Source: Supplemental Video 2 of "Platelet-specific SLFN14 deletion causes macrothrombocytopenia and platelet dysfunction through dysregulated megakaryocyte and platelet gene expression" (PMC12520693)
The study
The authors made mice in which Slfn14, which encodes an endoribonuclease, is deleted in megakaryocytes and platelets by PF4-Cre, and test what the gene does in platelet production and function. Mutations in human SLFN14 are linked to an inherited bleeding disorder.

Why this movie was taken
It is part of an in vivo thrombosis assay. Arterioles of the cremaster muscle of living male mice were injured with a laser and filmed. According to the figure legend, this movie is from a homozygous Slfn14 fl/fl PF4-Cre mouse; Supplemental Video 1 is the Slfn14 +/+ PF4-Cre control. Single panel: brightfield (grey) overlaid with fluorescence (green) from injected DyLight488-conjugated anti-GPIbβ antibody, which labels platelets. The printed clock runs from 0 to about 180 s, with about 322 distinct frames (roughly 0.56 s apart). No scale bar is visible. The exact moment and site of the injury relative to the clock are not stated.

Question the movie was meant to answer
After a laser injury, where and when do platelets accumulate in the arteriole, and how does any accumulation change over time?

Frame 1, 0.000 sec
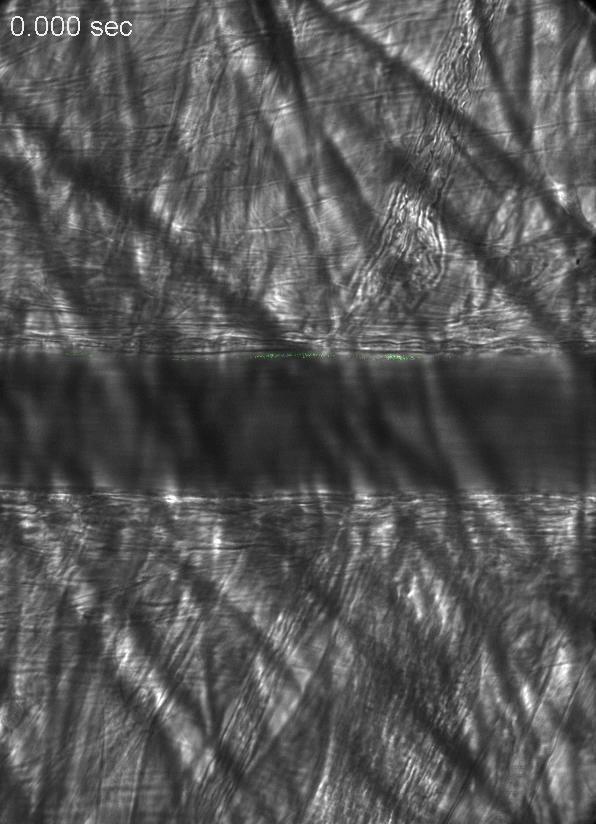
This arteriole carries blood through the cremaster muscle of a living mouse whose megakaryocytes and platelets should lack Slfn14. Its wall, an endothelial lining wrapped in smooth muscle, shows as fine lines along both edges of the lumen, with muscle fibres and connective tissue around it. Red cells absorb light and darken the lumen, and no individual cell can be resolved, as expected if blood is moving fast. In flowing arterioles, red cells crowd the centre and push platelets toward the wall, where intact endothelium keeps them quiescent with nitric oxide and prostacyclin. Laser injury breaks that restraint: in other studies, platelets are captured partly through GPIb binding von Willebrand factor, then thrombin activates them and integrin αIIbβ3 links them together. The experiment asks whether platelets made without Slfn14 can still build and hold such a plug. Anti-GPIbβ labels resting and activated platelets alike, so its signal reports where platelets are, not whether they are activated.

No thrombus is present now. The lumen is open across its full width, and label forms only a thin, broken line inside one wall. These are probably marginated platelets passing by, although a few early adherent ones, or signal near the detection threshold, cannot be excluded from one frame.

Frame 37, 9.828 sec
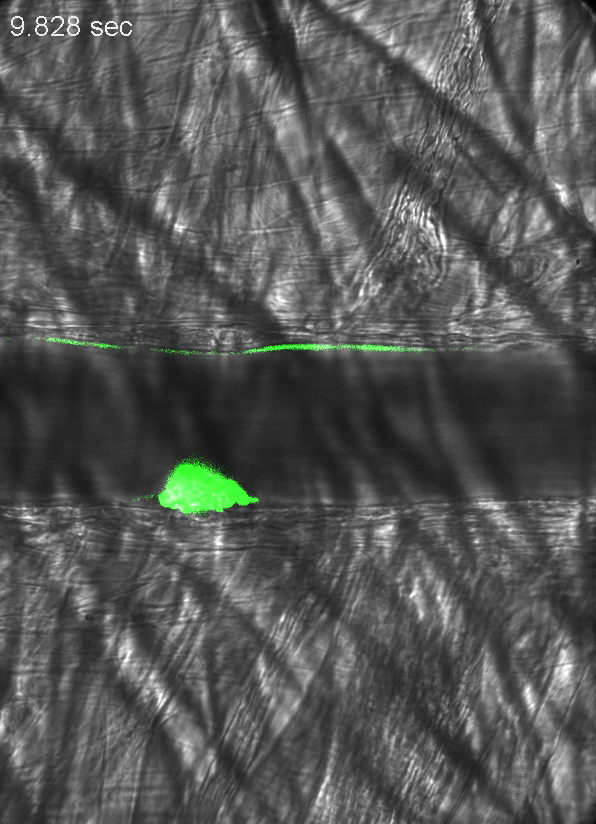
The arteriole wall has been injured, and platelets lacking Slfn14 are building a thrombus quickly. No platelets are bound along this wall at 2.1 s, but one small cluster sits there at 2.8 s, so the laser probably fired at about that time. Both wall edges step outward in the same interval, which could be local tissue movement, a wall response or a focus change. The first cluster broadens by 3.2 s and a second lies well downstream; by about 4 s a string of small clusters trails along the wall. At 4.9 s the main deposit is thickening beside a smaller cluster and a diffuse puff of platelets. By 6.7 s only the main mass remains; the others probably washed downstream. Its tapered tail suggests which way is downstream.

The mass then grows mostly inward over a nearly constant base, reaching about 30% of the lumen's width. Arriving platelets must therefore be sticking to platelets already bound, probably through αIIbβ3 and fibrinogen, with thrombin and released ADP activating newcomers. The ragged inner surface suggests loosely held platelets. Initial capture and aggregation clearly work here, though their efficiency needs the control. Label along the opposite wall nearly vanishes and returns, favouring passing platelets over stable adhesion.

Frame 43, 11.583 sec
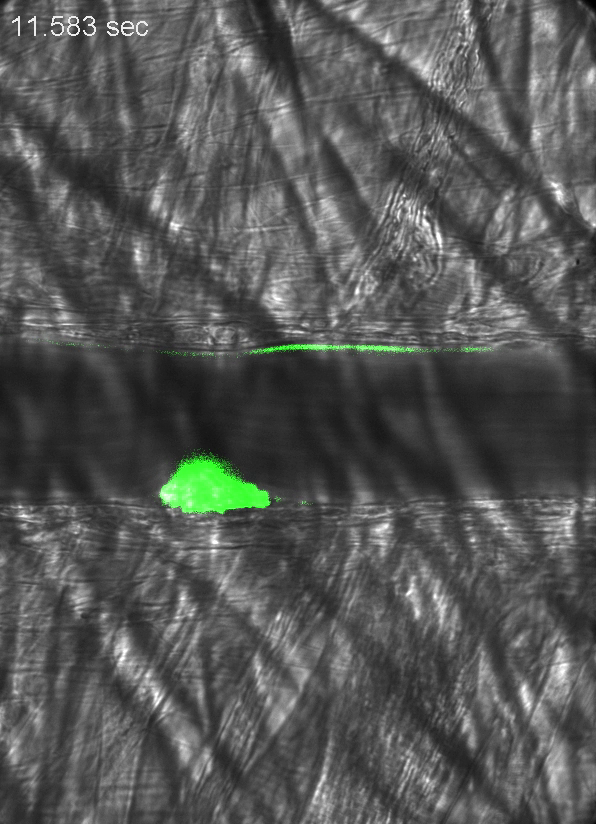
The platelet mass is now growing mainly along the wall, in what is probably the downstream direction, while its rise into the lumen slows. Its opposite edge stays anchored. The thin tail lengthens a little and thickens into a blunt lobe, and the crest shifts slightly the same way while gaining little height. Platelets are probably being recruited in the sheltered lee of the mass, where lower shear and lingering ADP and thrombin favour capture. Flow may also be dragging loosely bound surface platelets backward, and the frames cannot separate recruitment from redistribution.

The diffuse crest is consistent with a loose outer layer. Small patches of label beyond the tail appear, vanish and reappear, so they may be platelets shed from it or briefly touching the wall. No large piece breaks away, so these Slfn14-deleted platelets are holding together so far, and most of the lumen remains open.

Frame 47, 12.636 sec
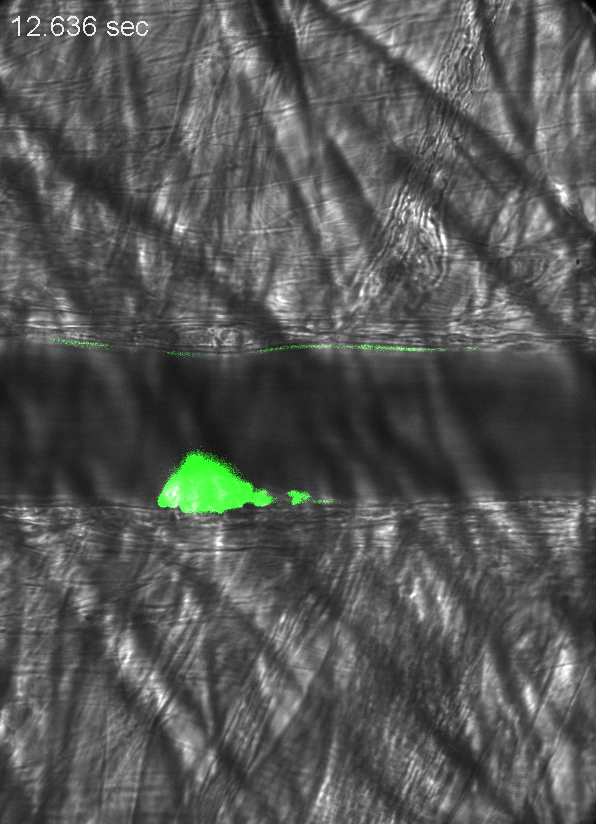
The thrombus is now probably shedding small platelet clumps from its downstream tail while its main body holds. At 12.3 s the blunt lobe has given way to a thin strand of platelets trailing along the wall. By 12.6 s the strand is broken, leaving a lobe on a narrow neck, a separate cluster and a faint streak beyond. Flow is probably drawing out loosely joined platelets until their contacts fail, which favours drag over simple recruitment as the source of the tail. New platelets touching down there could add to it.

The cluster lingers close to the wall, whereas platelets in free flow would probably clear the field between frames, so it may be tethered or rolling in slow near-wall flow. The main mass keeps its height, and its upstream foot extends slightly after a small patch of platelets appears there, consistent with capture on that face. So platelet contacts in this Slfn14-deleted thrombus seem firmer in its body than in its tail; control thrombi may shed this way too.

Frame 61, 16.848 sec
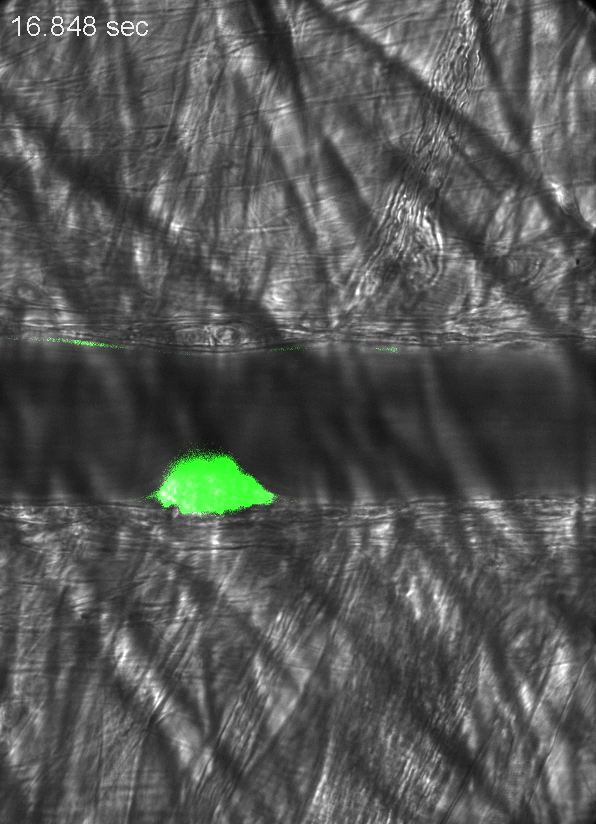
The thrombus has lost its loose tail and is rebuilding its downstream side while the body stays anchored. By 13.3 s the lobe, the separate cluster and the streak beyond are all gone, probably carried off as small emboli, so any tethering of that cluster was brief. The lee face is left blunt, sends out a short narrow lobe at 14.0 s, and is blunt again by 14.4 s. It tapers out again by 15.1 s. A thin strand of platelets trails from it at 16.1 s and is mostly gone at 16.8 s, leaving a thicker wedge where the narrow-necked lobe had been. Capture and shedding are therefore probably running together at this edge, each cycle lasting about a second.

The body gains no clear height, but its peak broadens into a flatter crest and its upstream shoulder fills slightly. New platelets may be filling its flanks while shear limits adhesion at the exposed top, or flow may be spreading loosely bound ones. Overall, these Slfn14-deleted platelets are still replacing their losses.

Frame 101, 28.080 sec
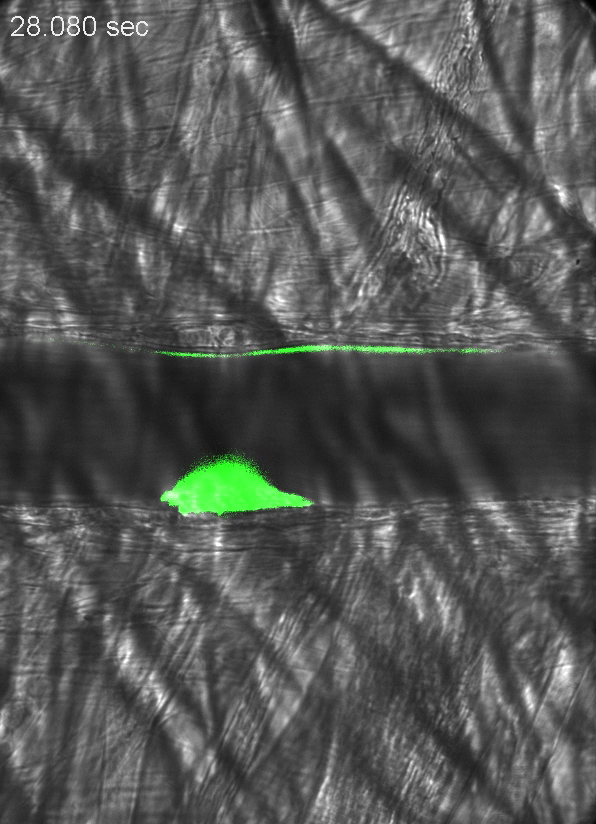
The thrombus has stopped gaining height but is still growing along the wall, reaching its largest size at about 25 s while its downstream side turns over and its base stays fixed. Its labelled area rises by nearly a fifth between 16.8 and 25.6 s, so capture still exceeds loss. The lee side is blunt again at 19.0 s, so another piece was probably shed; by 20.0 s a thin strand trails from it, and by 24.6 s platelets have filled it into a solid wedge. The wedge is fullest at 25.6 s, is drawn into a longer, thinner strand by 26.7 s, and is shorter at 28.1 s, though still well beyond the edge seen at 16.8 s. Platelets here are therefore being held longer than in the earlier lobes, perhaps as thrombin and fibrin strengthen their contacts, though neither is labelled.

The crest wavers and ends slightly lower, so addition at the exposed top no longer exceeds loss; the growth has gone into the lee. Label on the opposite wall brightens at 24.6 s, fades at 25.6 s and returns at 28.1 s, which again suggests passing platelets, or fluctuating detection, rather than a second thrombus.

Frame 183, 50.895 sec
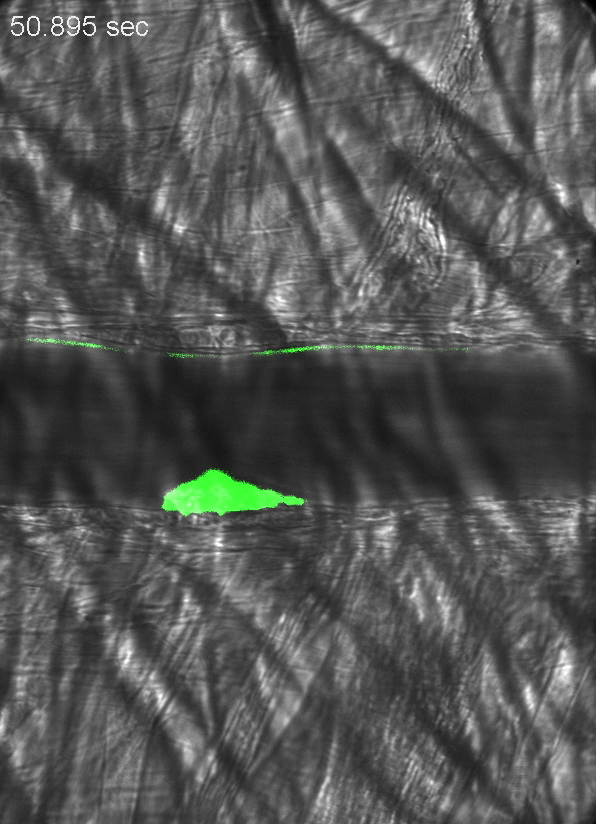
The thrombus loses more than a quarter of its labelled platelets, much of it in one tail-shedding event, while its base holds. The crest flattens by 31.9 s. At 33.7 s the lee side is drawn out into a strand that makes the whole thrombus over a third longer; the strand beads at 34.0 s, breaks into pieces at 34.7 s, and is gone by 35.8 s. The downstream wedge goes with it, so my suggestion that its contacts were strengthening does not hold up. Flow probably stretched loosely joined platelets until the links between them failed. Comparable stretching followed by abrupt embolization occurs in a wild-type laser-injury thrombus (PMC10771506).

The crest partly rebuilds by 39.3 s, then drops again, ending about a quarter lower than at 28.1 s. The diffuse outer layer is much reduced by 50.9 s, leaving a sharper edge and a peak slightly farther upstream. In other laser-injury studies, a loosely packed shell surrounds a more strongly activated core. Shell loss would fit here, but anti-GPIbβ cannot identify a core, and platelet contraction could also lower the crest.

Long tails form again at 46.0 and 50.5 s and are soon lost, leaving a narrow-necked one. Capture therefore continues, but these Slfn14-deleted platelets are no longer fully offsetting losses.

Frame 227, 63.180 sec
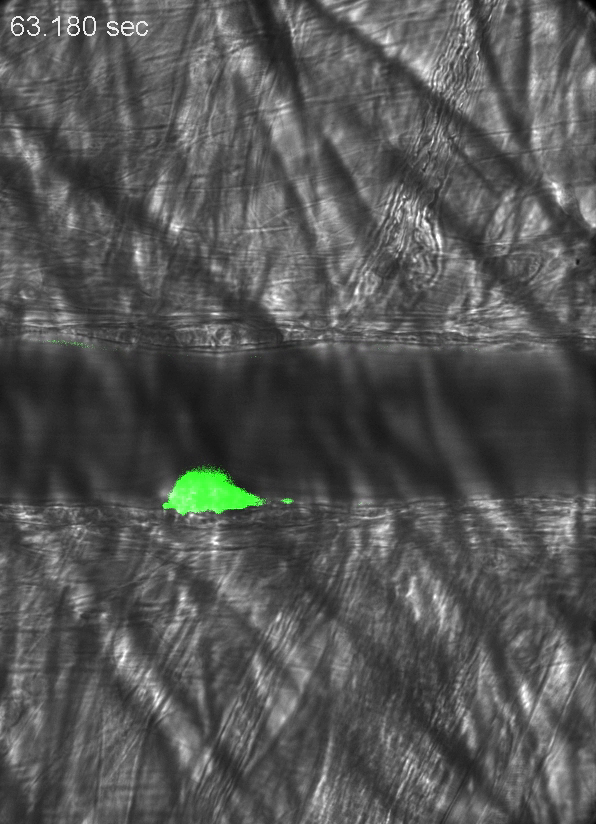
The thrombus loses more platelets abruptly and then recovers only part of them, mainly on its exposed top. The peak flattens and the tail breaks into fragments by 52.7 s. By 54.4 s a raised lobe stands on the lee side, and at 54.8 s it is gone, taking about a quarter of the labelled area within roughly half a second. Flow had probably pushed surface platelets into the lee, where they broke away together. From about 57 s, and clearly by 59.3 s, a new crest rises over the upstream half and gains a diffuse outer layer. By 63.2 s it is a broad dome about as high as at 50.9 s, but the labelled area is still about a sixth smaller.

Platelets arriving from upstream are probably sticking to still-reactive platelets there, although some of the new height could be redistribution. Meanwhile the tail shortens and a small cluster lies detached beyond it, so the thrombus is more compact along the wall. These Slfn14-deleted platelets can still recruit about a minute after injury, but recruitment does not make good the loss, and the diffuse layer suggests the new ones are loosely held.

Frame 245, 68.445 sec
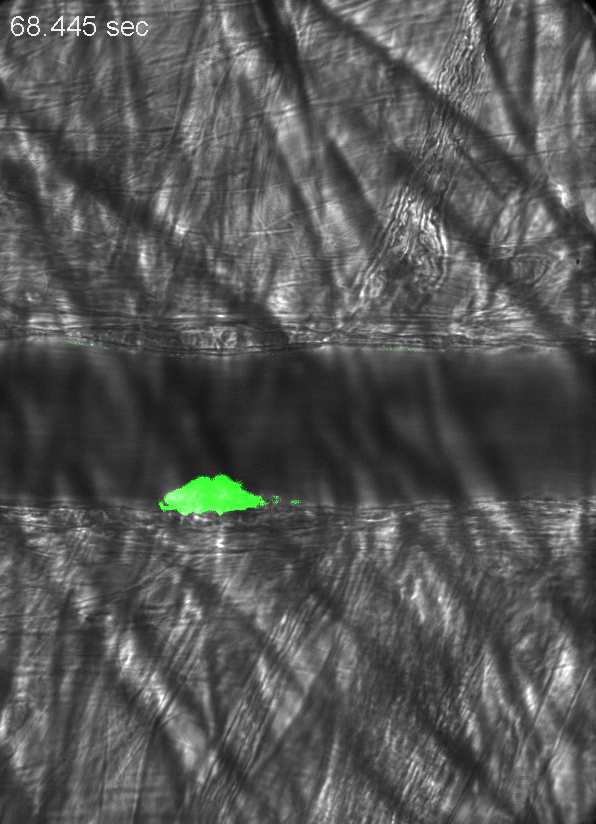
The new outer layer did not last: within about five seconds the thrombus lost most of it, supporting my reading that those platelets were loosely held. At 64.9 s a broad second lobe swells behind the dome as the dome drops slightly. The labelled area rises by about an eighth at the same time, so newly captured platelets probably joined those that flow slid into the lee. That lobe subsides by 66.0 s and the added area is lost, so platelets were probably shed. The downstream side then draws out into a knobbly tail by 67.4 s and breaks into small clusters by 68.4 s.

A small platelet cluster beyond the tail is present at 63.2 s and sits at almost the same wall site in most later frames of this interval. It is therefore tethered there or repeatedly replaced, rather than a fragment just released.

The thrombus ends about a fifth lower, sharper-edged and twin-peaked, its upstream slope reduced, while its base stays anchored. These Slfn14-deleted platelets can still be captured, but contacts at the exposed surface seem unable to hold them for long.

Label on the opposite wall brightens along one stretch at 63.9 s, is much fainter by 66.7 s and briefly returns, building no deposit.

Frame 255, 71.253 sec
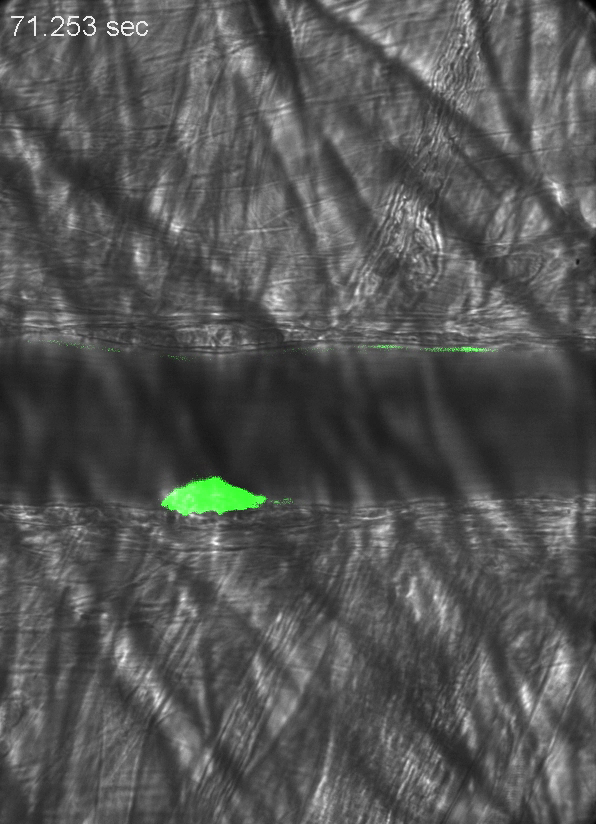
Flow is probably dragging a loosely bound group of platelets over the thrombus surface and into its lee, where some break off. The downstream of the two peaks shifts along the thrombus by 68.8 s and forms a steep lobe at the lee end by 69.5 s, covering roughly a third of the thrombus length in about a second. That is far slower than free flow would carry platelets, so they are likely sliding or rolling while partly attached. By 70.6 s the lobe has subsided and fragments lie beyond it, which favours redistribution followed by shedding over capture in place, although some platelets may have merged into the body.

The remaining peak drifts slightly downstream, leaving a single-crested mass of similar height and unchanged base. A small platelet cluster touches the wall just upstream at 70.6 s and is gone by 71.3 s without visibly enlarging the foot, so stable capture there is not evident.

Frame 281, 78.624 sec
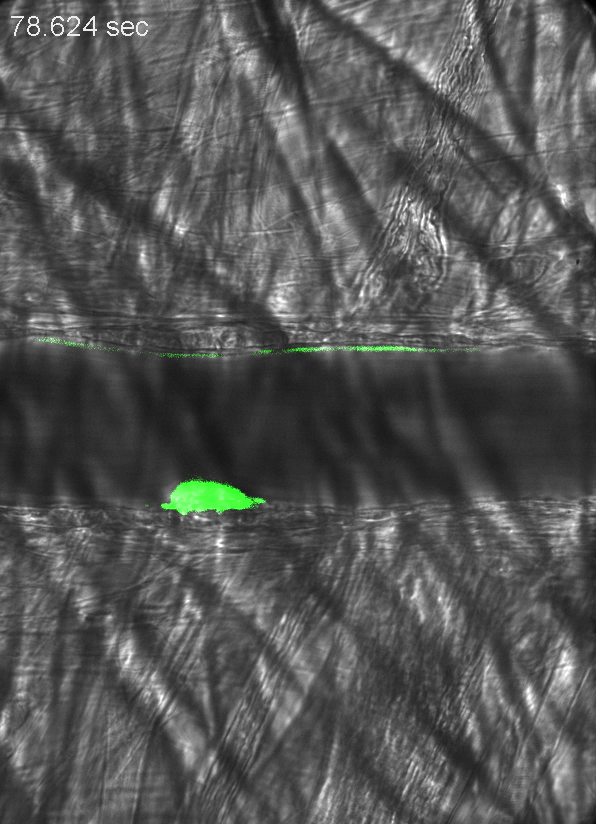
The thrombus goes through another cycle of surface gain and loss, ending as a more compact mass on its fixed base, with about a sixth less labelled area. By 74.1 s its crest has risen under a diffuse layer, probably newly captured platelets, and its tail has gone. About a second later the crest is lower and a narrow-necked lobe reaches into the lee, as expected if flow dragged some of that layer downstream. The lobe is gone by 75.8 s; a tapering wedge replaces it at 76.2 s and retreats by 76.9 s with a fragment beyond, and only a thin tail is left by 78.6 s. Platelets were therefore probably shed there at least twice.

The upstream shoulder is now fuller and steeper, giving a rounded dome slightly lower than before, through capture on that face, redistribution or compaction. A thin foot has appeared along the upstream wall with a speck of label ahead of it, suggesting fresh capture, though its persistence is untested. Label along the opposite wall fades, then brightens over a long stretch without thickening, so still no second thrombus.

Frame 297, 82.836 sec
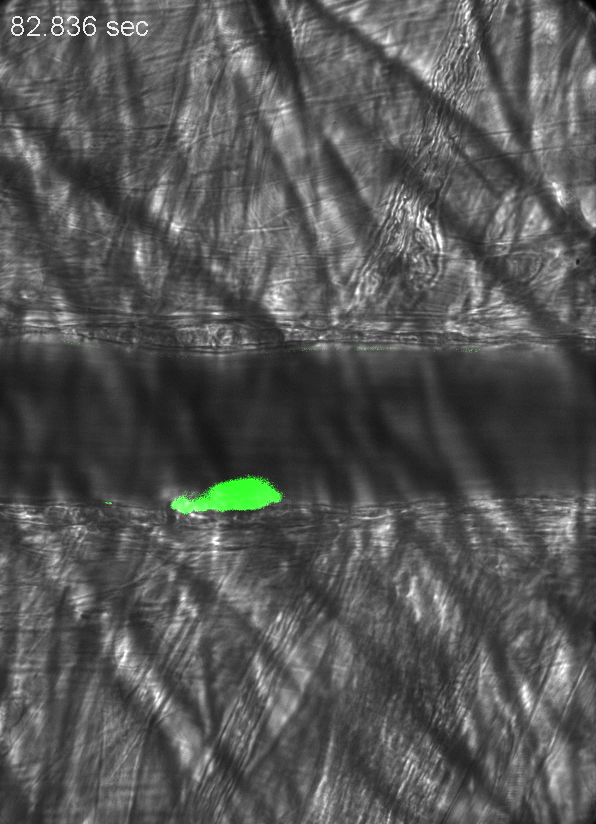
Flow is now displacing the upper bulk of the thrombus downstream over a base that stays put, well beyond the surface shedding seen so far. The crest first rises and the lee side fills by 80.7 s, probably as new platelets join, so drag on the mass would increase. By 81.4 s about a fifth of the labelled area has gone, leaving a steep, narrow dome, so a sizeable group was probably shed from its flanks. The crest then moves downstream, and between 81.8 and 82.8 s the upstream shoulder collapses and the lee front advances. A low knob of platelets still holds the original upstream edge, joined by a sloping bridge to the displaced mass. Label increases again at 82.8 s, so capture in the lee adds to the change, but the crest's stepwise shift favours displacement.

The lower edge of the thrombus, including two small bumps pressed against the wall, keeps its position throughout. Platelets above the wall layer are therefore sliding or shearing over those bound to it, probably because contacts between platelets yield before the attachments to the wall. The upstream foot was gone by 79.7 s; a thin strand of platelets there at 80.7 s may then have joined the mass.

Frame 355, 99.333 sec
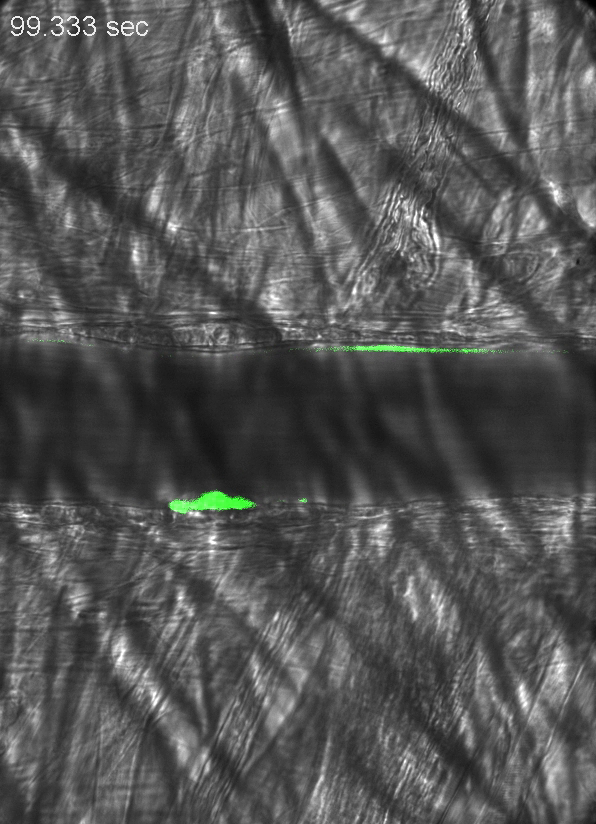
The thrombus loses its displaced bulk in one abrupt step, then rebuilds on the remnant and sheds again. Within 0.7 s of 82.8 s nearly half the labelled area is gone, and at 83.5 s only a low layer of platelets remains over almost the whole original base, with a small piece at its lee end. Loss this fast points to a large embolus or several leaving together. The failure ran through the mass above this near-wall layer.

The remnant still captures platelets: a diffuse dome builds from about 87 s, regaining more than half the lost area by 93.0 s. Its crest then shifts downstream by 94.1 s. At 95.5 s the mass swells and stretches into a long lee lobe; by 95.8 s part has broken off as a diffuse puff, a detached cluster lies beyond at 96.5 s, and the mass is low by 97.6 s. It ends with less than half its area at 82.8 s. This is the same order again: capture, displacement into the lee, then loss. These Slfn14-deleted platelets seem to bind more firmly near the wall than above it.

Label on the opposite wall fades, then returns as a brighter, slightly thicker streak. It has come and gone from frame to frame throughout, so passing platelets fit better than adhesion.

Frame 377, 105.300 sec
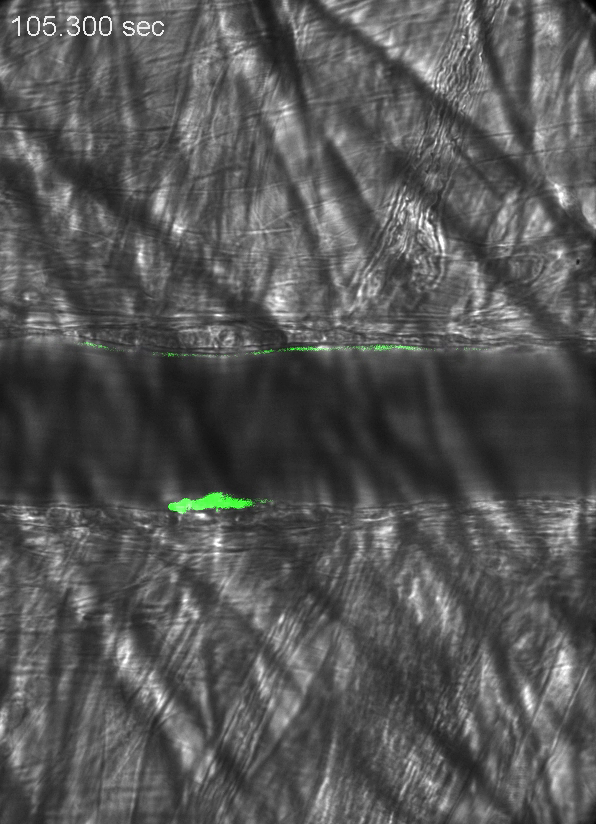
The remnant thrombus goes through a quick cycle of gain and loss and returns to almost the same low mass, so its platelets near the wall persist while those above turn over. Its crest rises into a steeper peak by 101.1 s, probably as arriving platelets stick to it. Flow then seems to carry this addition along the thrombus: the crest leans downstream at 102.1 s, reaches the lee end by 103.2 s, and flattens into a long tail with a fragment beyond at 104.2 s. By 105.3 s only a short, faint tail remains, so some platelets were probably shed. The upstream end hardly moves, consistent with firmer attachment there.

These Slfn14-deleted platelets therefore still recruit, but the new layer lasts only a few seconds.

Label on the opposite wall nearly vanishes at 101.1 s, returns at 102.1 s and vanishes again at 103.2 s, so the thicker streak at 99.3 s was not lasting adhesion. Passing platelets or fluctuating detection fit better.

